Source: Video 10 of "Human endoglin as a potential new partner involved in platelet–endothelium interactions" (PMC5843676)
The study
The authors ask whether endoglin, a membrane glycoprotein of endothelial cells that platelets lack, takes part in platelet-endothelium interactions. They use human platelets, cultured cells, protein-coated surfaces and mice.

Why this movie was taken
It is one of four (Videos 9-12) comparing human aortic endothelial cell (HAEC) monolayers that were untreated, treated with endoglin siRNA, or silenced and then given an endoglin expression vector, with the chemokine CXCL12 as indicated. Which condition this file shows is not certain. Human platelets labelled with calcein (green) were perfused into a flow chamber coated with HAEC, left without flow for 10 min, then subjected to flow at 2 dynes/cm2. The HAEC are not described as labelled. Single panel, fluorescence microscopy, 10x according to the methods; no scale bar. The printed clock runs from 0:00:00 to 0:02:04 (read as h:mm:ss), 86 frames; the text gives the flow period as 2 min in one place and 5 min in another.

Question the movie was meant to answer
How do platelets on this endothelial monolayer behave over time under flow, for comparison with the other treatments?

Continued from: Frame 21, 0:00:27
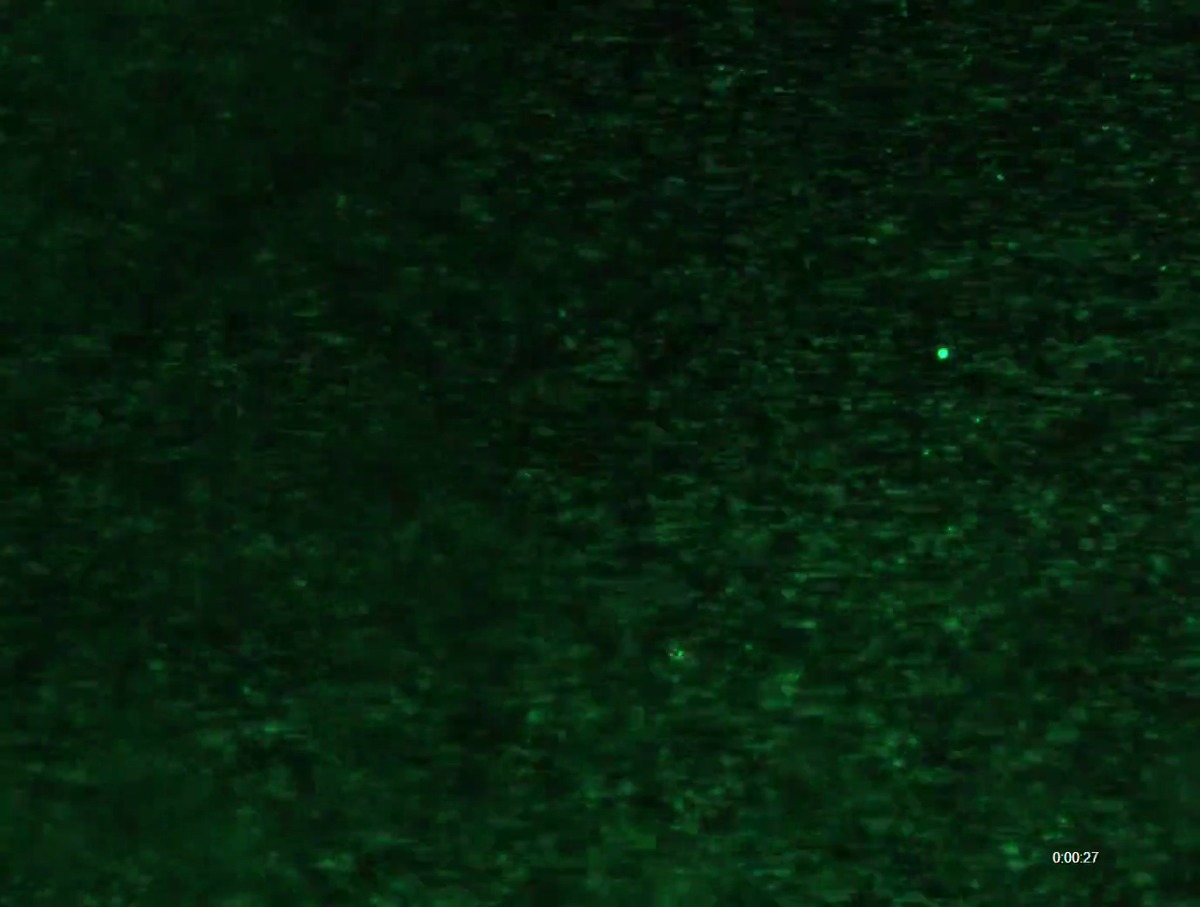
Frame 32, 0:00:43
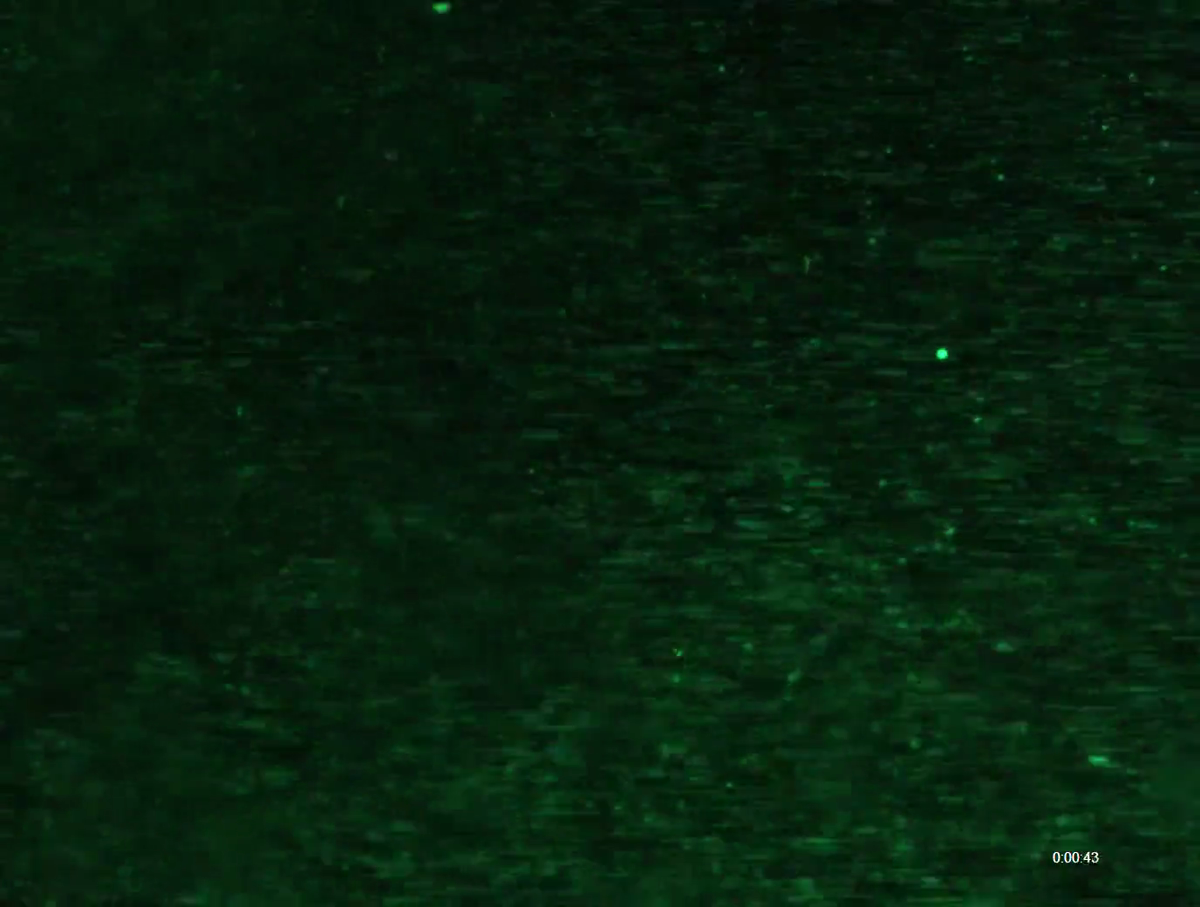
Firm adhesion has now lasted 16 more seconds of drag, the longest test so far, but one long-held platelet has probably let go. The brightest body moves by less than a tenth of its diameter and has not grown, and its nearest compact neighbour holds, as do scattered points along the less crowded margin and a few on the dimmer side. The second neighbour stays bright until about 0:00:37, then loses more than half its signal in a single step by 0:00:39, and only a faint remnant stays. A sudden, lasting drop while its surroundings are unchanged favours release of a platelet over veiling or bleaching, with perhaps another one left at the site.

The deep patch that looked like possible recruitment has thinned to a couple of compact points, favouring a few bound platelets under transient overlap. Farther along the axis, one bound site recurs throughout and now appears as two or more points, while a loose group nearby keeps its place. Small clusters may therefore be forming or simply becoming easier to see, since the haze of free platelets has fallen to a steady low level. Two bright, elongated bodies are newly present and may be passing aggregates.

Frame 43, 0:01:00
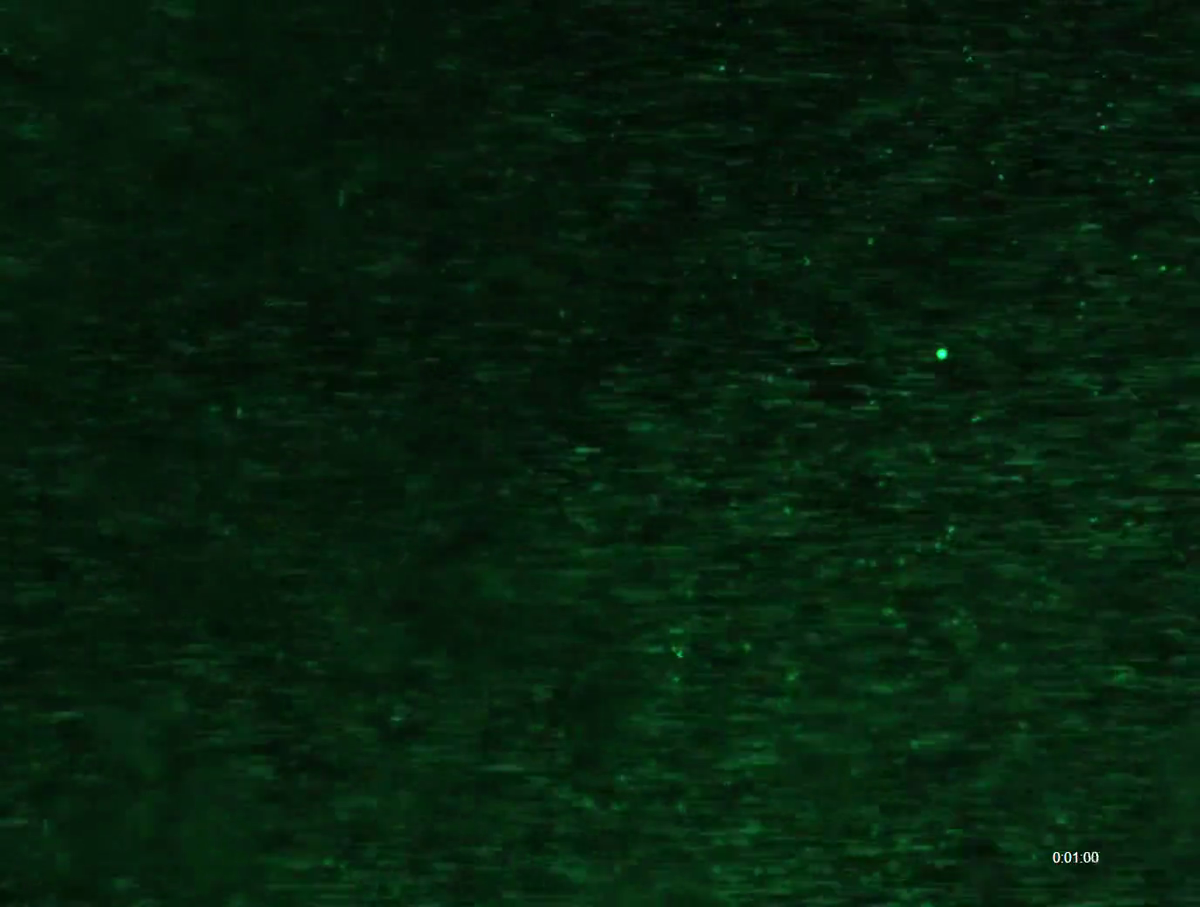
Firm adhesion now spans a full minute of flow, and bound platelets are becoming easier to see as small groups rather than as a growing thrombus. The brightest body keeps its place and has not grown. Its nearest compact neighbour stays attached but lengthens along the flow axis and by about 0:00:55 shows two lobes, so it is probably a pair of platelets being drawn apart rather than one. The multipoint site farther along the flow axis persists as two or three points with another just beside it.

In the denser region, the short oblique trail beside one held platelet resolves into separate points that recur at the same sites over the last several seconds. Most of these sites already carried signal at 0:00:09, so the row was probably bound early and is being unmasked more than newly built. This strengthens the earlier idea of platelets bound side by side. Their spacing suggests individual attachments to the endothelium, perhaps along a cell border or a ligand-rich patch, more than platelets stacking on one another.

Both bright elongated bodies have gone, and another came and went on the dimmer side, consistent with passing aggregates that failed to attach.

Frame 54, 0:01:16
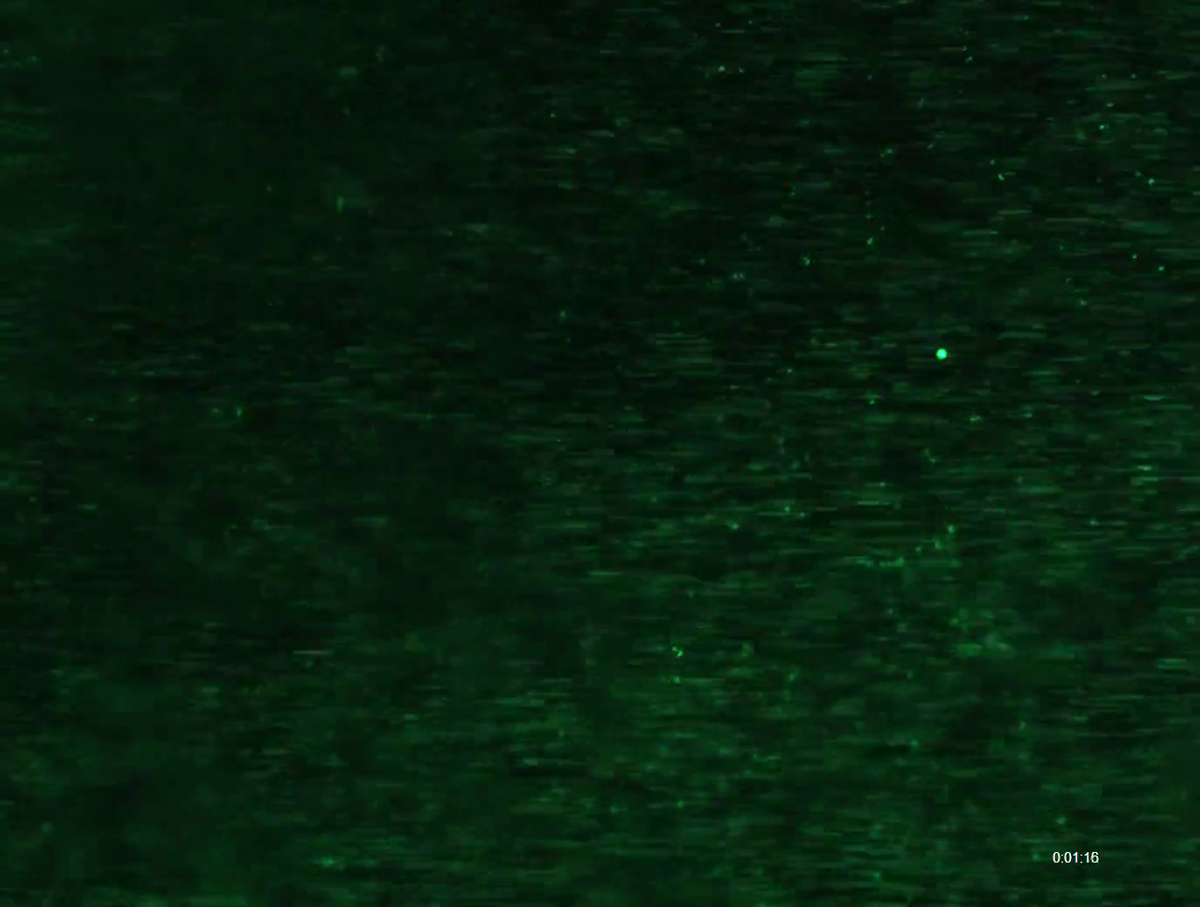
Platelets that had gained a foothold stay attached through another 16 seconds of drag, but a few of them creep along the flow axis instead of holding still. The brightest body has neither moved appreciably nor grown. Its nearest compact neighbour is now clearly two-lobed, with one lobe edging away from the other. The multipoint site farther along the flow axis still shows a close pair with a separate platelet beside it.

The oblique trail recurs at the same sites throughout, which makes chance overlap of passing platelets unlikely and supports several platelets bound side by side. Its far end looks longer by 0:01:16 because the platelet there slides away from the rest by roughly half the brightest body's diameter, in the same direction as the creeping lobe. Nearby points do not shift, so this is real movement on yielding, re-forming bonds and not new capture at that end or drift of the view. A loose group nearby also recurs at one site and ends hazier, probably because free platelets are slowing or overlapping above bound ones.

Along the less crowded margin, a few extra points beside established ones may be captures or older platelets unmasked; the number of persistent sites hardly changes. Streaks everywhere show that most platelets still pass without binding.

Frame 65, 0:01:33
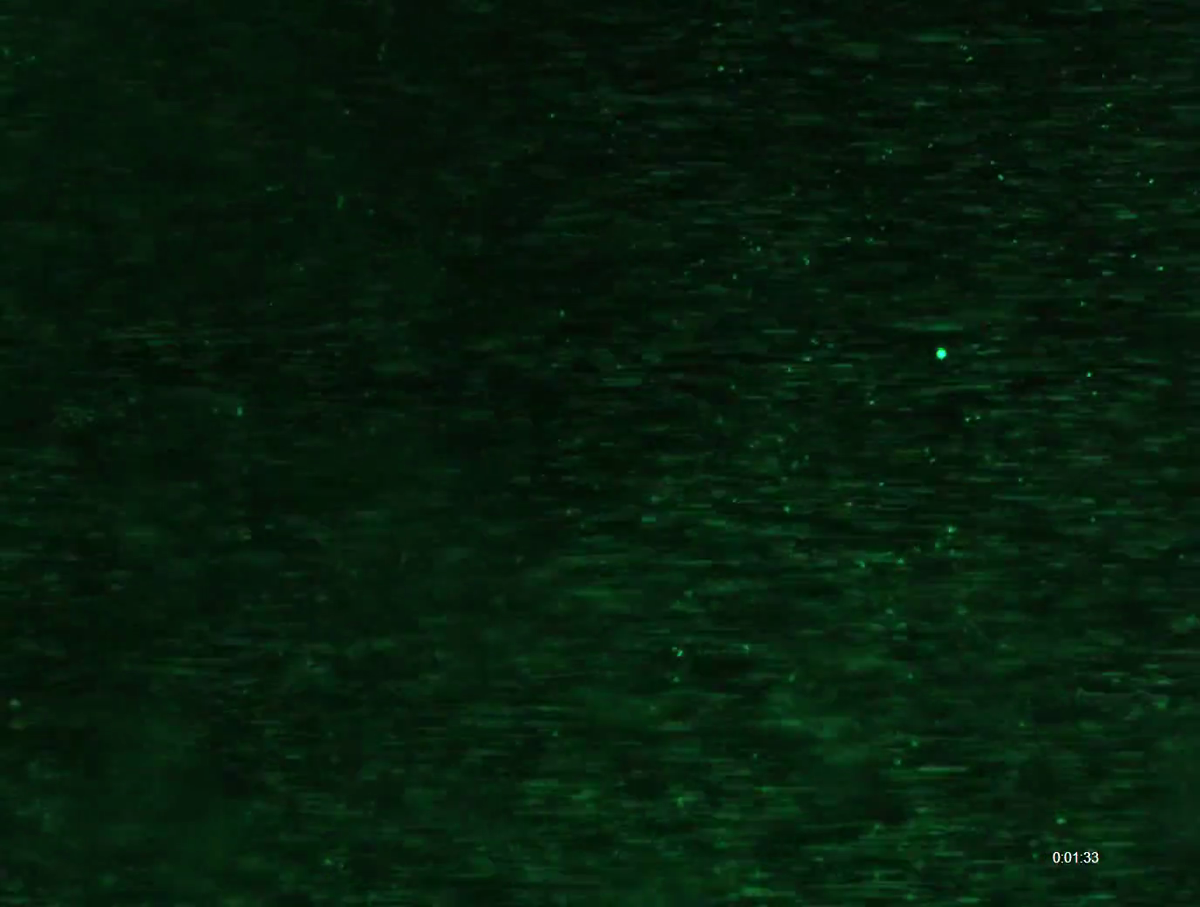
Established adhesions survive another 17 seconds of drag, and one bound pair comes apart. The brightest body stays in place, as do the close pair and separate platelet at the multipoint site. In its nearest compact neighbour, one platelet stays fixed while the other creeps away along the flow axis, until by 0:01:33 a gap about as wide as the brightest body separates them. The second point was therefore neither a capture nor a newly unmasked neighbour. Slow travel without loss suggests that bonds break at one edge and form at the other, or that a stretched membrane tether pays out; calcein cannot tell which. Material that briefly thickened around the multipoint site cleared without enlarging it, as expected of passing platelets.

The row's far-end platelet remains a compact point but has crept a little farther in the same direction. In the loose group, the brightest point flares at about 0:01:24 and is gone by 0:01:33 while a softer one beside it stays, so one platelet may have been released.

More small points stand out along the less crowded margin, but the surrounding haze has also thinned, so washout of free platelets could explain much of any apparent rise.

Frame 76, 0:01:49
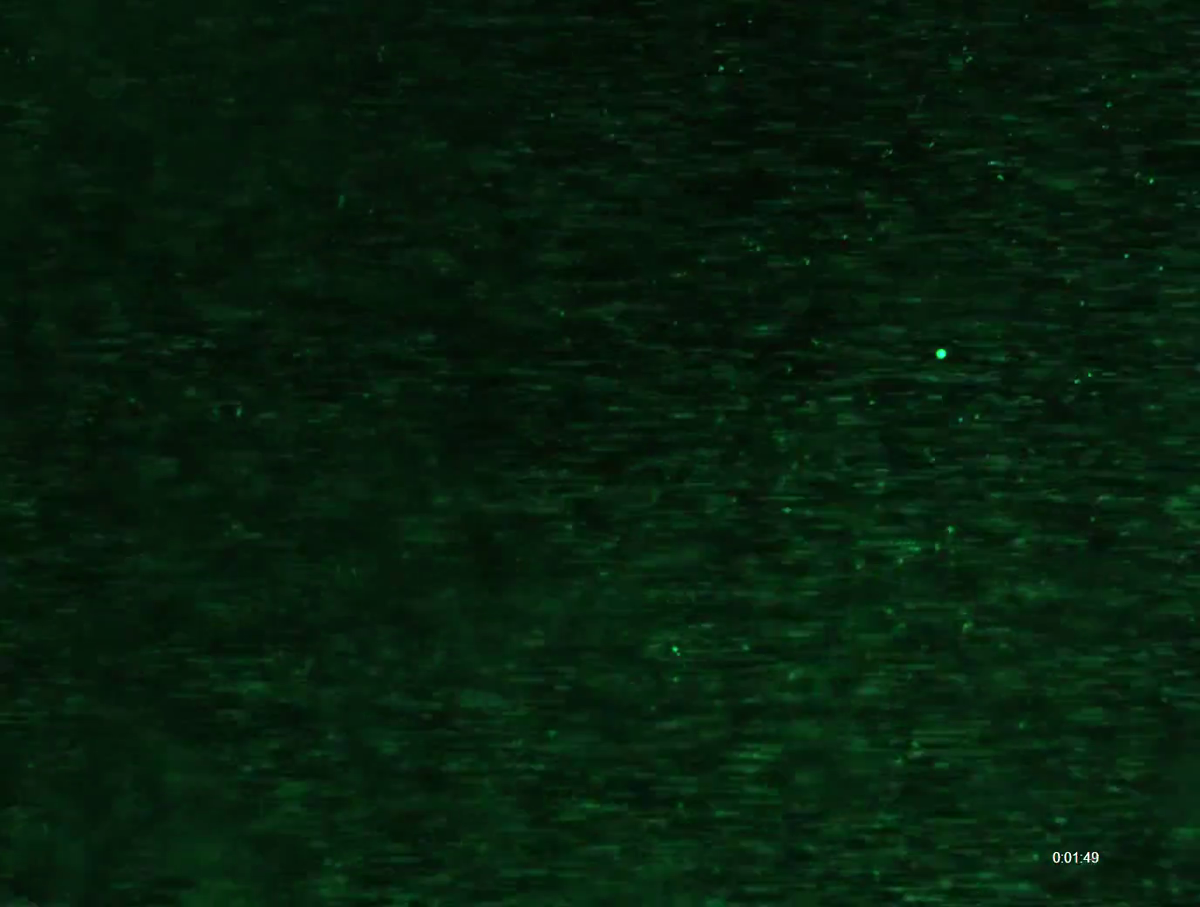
Bound platelets now show creep, release and capture, with little net change in their number. The brightest body stays in place without growing. The creeping platelet beside it travels about two thirds of that body's diameter farther from its stationary partner. The oblique row remains recognisable, although its crept far end is partly overlain by a passing streak at 0:01:49. A compact platelet near the far edge of the denser region dims but still holds its site.

In one close pair elsewhere in the denser region, the brighter member abruptly loses most of its signal at about 0:01:37, leaving a small remnant, which favours release. Its partner roughly doubles in brightness at 0:01:45 and stays bright, as if another platelet had joined it.

In the loose group, the point lost by 0:01:33 does not return. A compact point instead appears at 0:01:45, about one brightest-body diameter from the lost site, and keeps its place to 0:01:49. It is the clearest new capture so far, though still only seconds old. Most other platelets still pass without binding.

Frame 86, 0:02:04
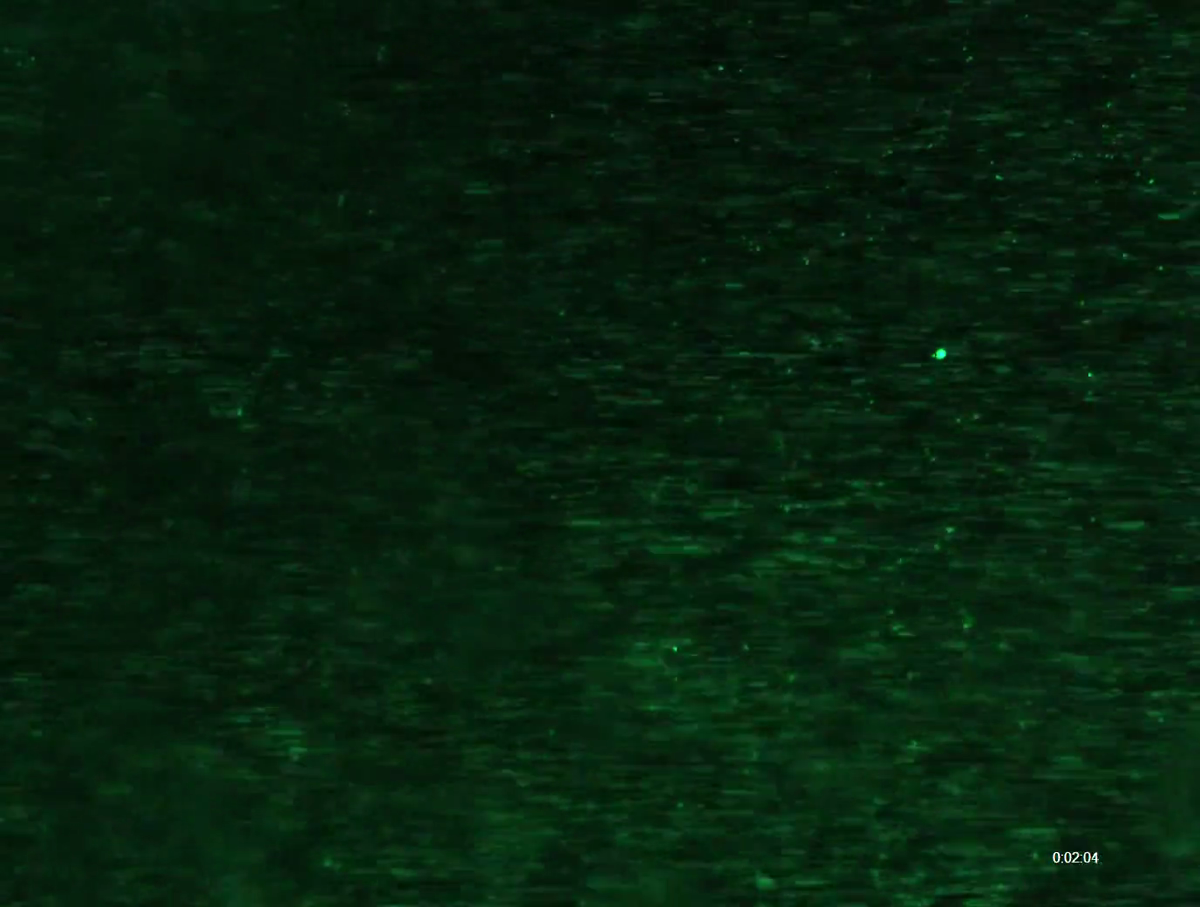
Firm adhesion outlasts the final 15 seconds of drag, leaving a scattered bound minority after two minutes of flow. The brightest body is still in place; a faint point touching one side at 0:02:04 could be a tethered platelet or one passing, and no later view can test it. The platelet that appeared in the loose group at 0:01:45 is still there, so that capture has now withstood almost 20 seconds of drag. The creeping platelet near the brightest body has almost stopped, still well separated from its partner. The oblique row keeps its main points, but its crept far-end platelet fades in the last seconds, as does the one near the far edge of the denser region; both may have let go, although haze is slightly heavier again.

The deep held platelet briefly gains hazy material beside it, and the multipoint site brightens for a moment. Both clear within seconds while the bound points remain, so the contacts were short-lived or merely overlaps.

Stable attachment without thrombus growth suggests that bonds to the endothelium or exposed matrix dominate, with little platelet-platelet recruitment. Whether endoglin, αIIbβ3 or CXCL12 supports those bonds requires retained-platelet counts from the matched conditions; most platelets still stream past.

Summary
Calcein marks human platelets flowing over an unlabelled aortic endothelial monolayer. Drag tests whatever contacts formed during the static period, and only platelets whose bonds outlast it remain. At 0:00:00 dense platelets are mostly drawn into parallel streaks, so flow has already begun. From 0:00:04 a mobile majority separates from a scattered minority that keep their positions. The signal over the whole field rises by about 60% to 0:00:10, then falls back by 0:00:31, probably as a dense cloud of free platelets is swept through. Between 0:00:10 and 0:00:27 most candidate captures disappear within seconds, while established platelets remain. Nearly nine in ten of the sites held late in the movie already carry signal in its first 18 seconds, so most of the retained population was probably bound before or at flow onset. A few bound platelets creep, at least one is probably released (0:00:39) and one is captured and held (0:01:45). No thrombus grows, and free platelets still stream past at the end.

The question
Partly answered. On this monolayer most platelets are carried along by flow, while a scattered minority, about 150 persistent points in the field, resist it for up to two minutes. The frames at 0:00:00, 0:00:18, 0:00:43 and 0:02:04 show this, with streaks passing recurrent compact points. That number changes little (about 150 early, 165 late), and thinning haze could account for the difference, so no net rise in adhesion is established. Contacts formed during flow are mostly brief. The movie does not answer whether endoglin or CXCL12 alters retention. By the same threshold the three companion HAEC movies keep fewer persistent points (roughly 30 to 80), but brightness, focus and platelet loading differ and the files do not state their conditions. Counts from labelled, replicated conditions are needed.

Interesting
First, some bound platelets creep. The nearest neighbour of the brightest body is a pair that becomes two-lobed by about 0:00:55 and separates by 0:01:33: one platelet stays while the other moves about one and a half brightest-body diameters, stopping near 0:01:55. The platelet at the row's far end also moves, and the brightest body shifts by about two thirds of its diameter, half of that by 0:00:04. Among long-held points 16 of 124 shift clearly and all in one direction, the one free platelets take in the companion movies, while their neighbours stay fixed; this is presumably downstream creep. Confidence in the movement is high, in its cause low: bonds may break and re-form, or membrane tethers may stretch. Faster imaging with a membrane dye, and blockade of integrin or of GPIb, would separate these.

Second, the oblique row (faint at 0:00:09, clear by 0:01:00, recognisable at 0:02:04) may follow a cell border, exposed matrix or a ligand-rich patch. Confidence in the row is high, in its cause low. VE-cadherin, matrix and endoglin staining after flow would help.

Third, the brightest body is much larger than single platelets yet recruits none lastingly. It could be a non-growing aggregate or a calcein-loaded leukocyte. Confidence in its identity is low; CD41 and CD45 staining would distinguish them, and P-selectin would report platelet activation.

